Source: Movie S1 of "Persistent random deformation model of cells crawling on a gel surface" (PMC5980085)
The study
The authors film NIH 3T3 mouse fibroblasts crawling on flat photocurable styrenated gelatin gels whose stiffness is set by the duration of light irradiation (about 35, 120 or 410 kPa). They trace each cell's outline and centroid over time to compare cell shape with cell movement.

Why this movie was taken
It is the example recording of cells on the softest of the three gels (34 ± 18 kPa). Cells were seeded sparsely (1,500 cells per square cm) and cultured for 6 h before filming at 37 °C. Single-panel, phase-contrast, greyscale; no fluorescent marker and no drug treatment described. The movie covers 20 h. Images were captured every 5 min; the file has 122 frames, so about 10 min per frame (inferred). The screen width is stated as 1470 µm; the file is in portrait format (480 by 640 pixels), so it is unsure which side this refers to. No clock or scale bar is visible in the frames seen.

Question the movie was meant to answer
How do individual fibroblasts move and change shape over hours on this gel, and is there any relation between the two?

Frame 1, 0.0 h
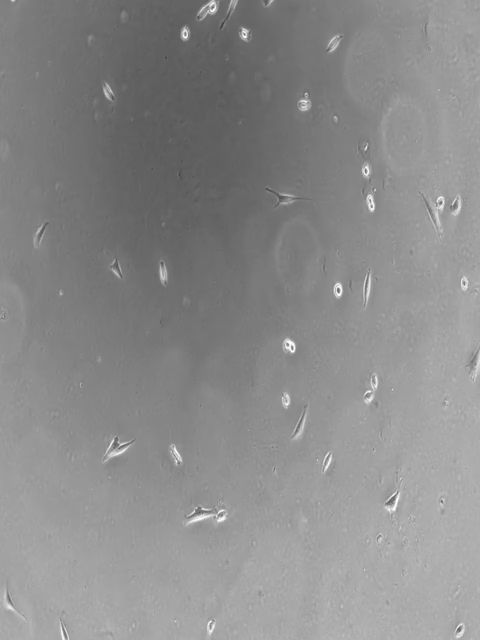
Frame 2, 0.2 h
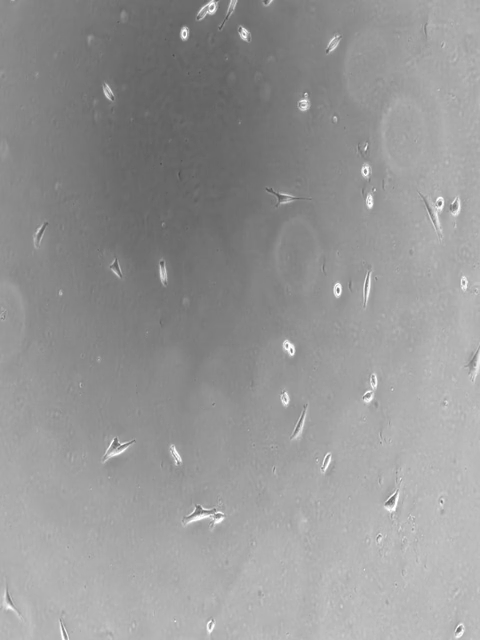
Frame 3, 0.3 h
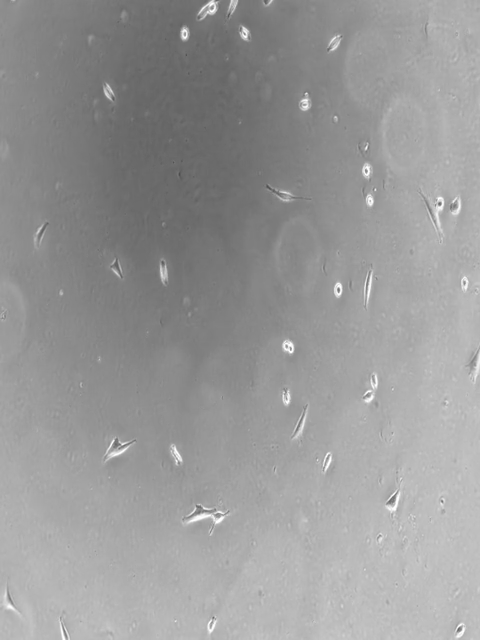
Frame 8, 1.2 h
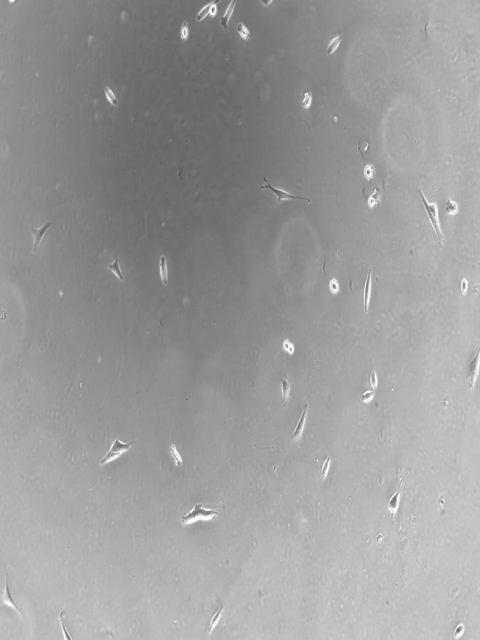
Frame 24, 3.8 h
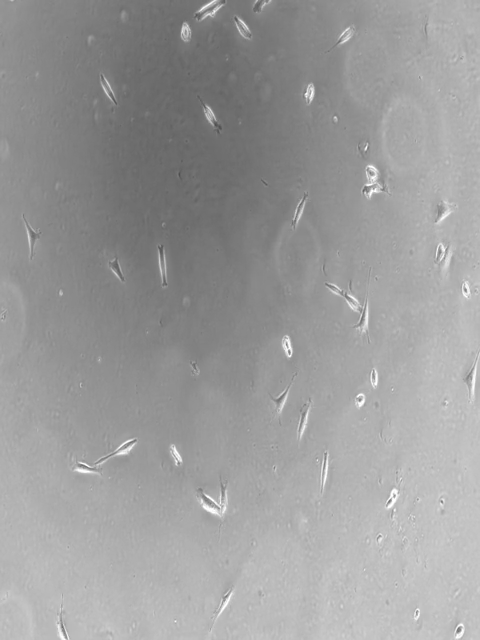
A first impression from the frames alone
A doublet becomes one round body for about 12 h, then becomes multi-lobed again after long contact with a spindle. Seen: two rounded bodies at the start lose their two lobes by 4.0 h and form one round body by 4.6 h. It stays round until about 16.5 h. A spindle touches it for several hours, tears from its tail and slips past at 16.4 to 16.5 h; from 16.7 h the round body shows two lobes, then a broader, squarish, multi-lobed outline by 17.7 to 20.0 h. Established: failed cytokinesis makes binucleate cells, and weakly adherent cells of some types can enter one another (entosis). Inference: possibilities include a binucleate cell re-entering mitosis, perhaps with more than two lobes, a cell-in-cell structure reopening, or two stacked cells parting. The timing after the spindle passes raises the chance that the contact disturbed it, or that part of the spindle stayed attached.

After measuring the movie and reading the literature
A cell pair merges, then re-lobes hours later
In one film, one two-lobed body of mouse fibroblasts became a single round body, stayed so for about 12 hours, then nearly doubled in outline and became lobed again; without stained nuclei or membranes, whether it was one cell or two cannot be told.

The tests that would decide this, a nuclear or membrane label and a z-stack, cannot be run here. What follows is one body in one field.

The shape sequence is real. A pair of rounded lobes in one bright outline persists for 3.8 h, swivelling and stretching but never parting. Between frames 24 and 25 the two dark cores join, and the body then rounds up. One core is counted in every frame from 25 to 92. Drift, saturation, splicing or loss of the body do not explain it.

The core count must be read with care. In 5 of 8 other tracked round bodies it also gives two cores, though for at most 3 frames in a row, against 23 here, and a second two-lobed body goes from two cores to one and back. Only the duration stands out.

Size gives mixed evidence. The doublet's outline, 151 px, is like that of one dividing cell in this movie, which suggests daughter-sized lobes. In 2 normal divisions rounding to parting took about 1.3-2.5 h, so a stalled sister pair is plausible. But during rounding the outline fell from 181 to 134 px before recovering, which partial overlap of two cells would also give.

The late change needs its timing corrected. A spindle cell touches the body from about 14 h and loses its tail between frames 100 and 101. The free edge is already moving outward at frames 95-99, and the body is still widening at frames 108-114, from 11.2 to 15.8 px between halo peaks. Outline area reaches 306 px, 1.8 times the round phase and above every reference body. It widens without lengthening and narrows again at frame 122. It shows two cores, then a ring with a crescent, then an irregular mass. Contact as a trigger is one coincidence, and another round body touched by a spindle did not become lobed.

A regressed sister pair entering another division leads at about 35%. Two separate cells, first overlapping and then side by side, are nearly as likely at about 32%. One lobed, spreading or dying cell is about 18%.

The only other movie is a simulation. The paper stops traces at collision or division and shows no such event in the figures opened. The nearest paper opened, on dermal fibroblasts, already filmed daughters lingering and fusing on 1.6 kPa gel, though not on 34 kPa. What remains new is one unproven case on a nominal 34 kPa gel, so I score it low.

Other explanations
1. Two separate cells overlapping or nestled, later side by side (about 32%). For: ring plus crescent at frames 117-121; the transient area fall at frames 28-31 (181 to 134 px); late body is twice as wide with unchanged chord. Against: one core in every frame 25-92, and area recovers to doublet size.
2. One single cell with lobes throughout, spreading, blebbing or dying late (about 18%). For: two-core patterns occur briefly in 5 of 8 other tracked round bodies and in a second two-lobed body that changes 2-1-2; irregular outline at frame 122. Against: 23 frames in a row here, longest elsewhere 3.
3. Cell-in-cell entry and reopening (about 8%). For: late ring and crescent. Against: no inner ring or vacuole in the 12 h round phase; entosis papers found concern epithelial and tumour lines (openings only).
4. Spindle material left on the body (about 7%). For: pale patch at upper left from frame 103, after the tail snaps; spindle outline 230-377 px before contact against 146-233 px at frames 104-108. Against: 294-340 px again at frames 109-110, so no clear loss; the measure is rough.
5. Spindle contact as trigger of the late change (separate question, untested): 1 event. Right edge moves before detachment. A second large round body touched by a spindle tip at frames 112-116 does not become multi-lobed, 0 of 1.

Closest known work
Nearest: PMC4571092 (opened, passages). Human dermal fibroblasts on soft 1.6 kPa gel: time-lapse shows daughters joined by midbodies for long periods, then fusing; about 23% fail. Same: a lingering pair becoming one. Different: human cells, failure on 1.6 kPa but not 34 kPa, imaging for 3-5 h only. Left as new: at most one possible case in NIH 3T3 on a nominal 34 kPa gel, followed 16 h longer, with identity unproven.
PMC3741384 (opened, passages): detached mouse fibroblasts stay bilobular, cycle into multilobular cells, some become binucleate on re-attachment. Differs: suspension culture.
PMC5823655 (opened, passages): BJ fibroblasts replated after suspension; tension-driven separation, slower on soft matrix; furrow regression uncommon, which speaks against my reading. It warns that two touching cells and one binucleate cell are often hard to tell apart.
PMC3208627 (opened, passages): drug-induced tetraploid 3T3 cells divide again, about 15-18% multipolar in controls.
PMC6702736 (not opened); PMC5624876, PMC5505699 (not opened).

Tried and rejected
- Drift, splice, saturation, lost or swapped body: rejected.
- Core count as a cell count: not reliable; 5 of 8 other tracked round bodies give two cores at least once, at most 3 frames in a row.
- 'The outline did not shrink at the merge', in my first version: withdrawn; it fell from 181 to 134 px and recovered.
- 'Normal division takes 1.2-1.5 h', in my first version: corrected to about 1.3-2.5 h in 2 divisions.
- Right-side chord as a spindle-free size measure: contaminated at frames 86-100; outside them it shows no increase.
- Late area increase as mask contact only: rejected, since the body is wide at frames 108-110 with the spindle nearly clear.
- Spindle mass transfer: no clear loss, rough measure.
- A repeat of the full sequence in this movie: none found. The body near (370,195) changes core number but its fate is lost among neighbours; the large mottled body near (305,155) was not seen as a two-lobed body.

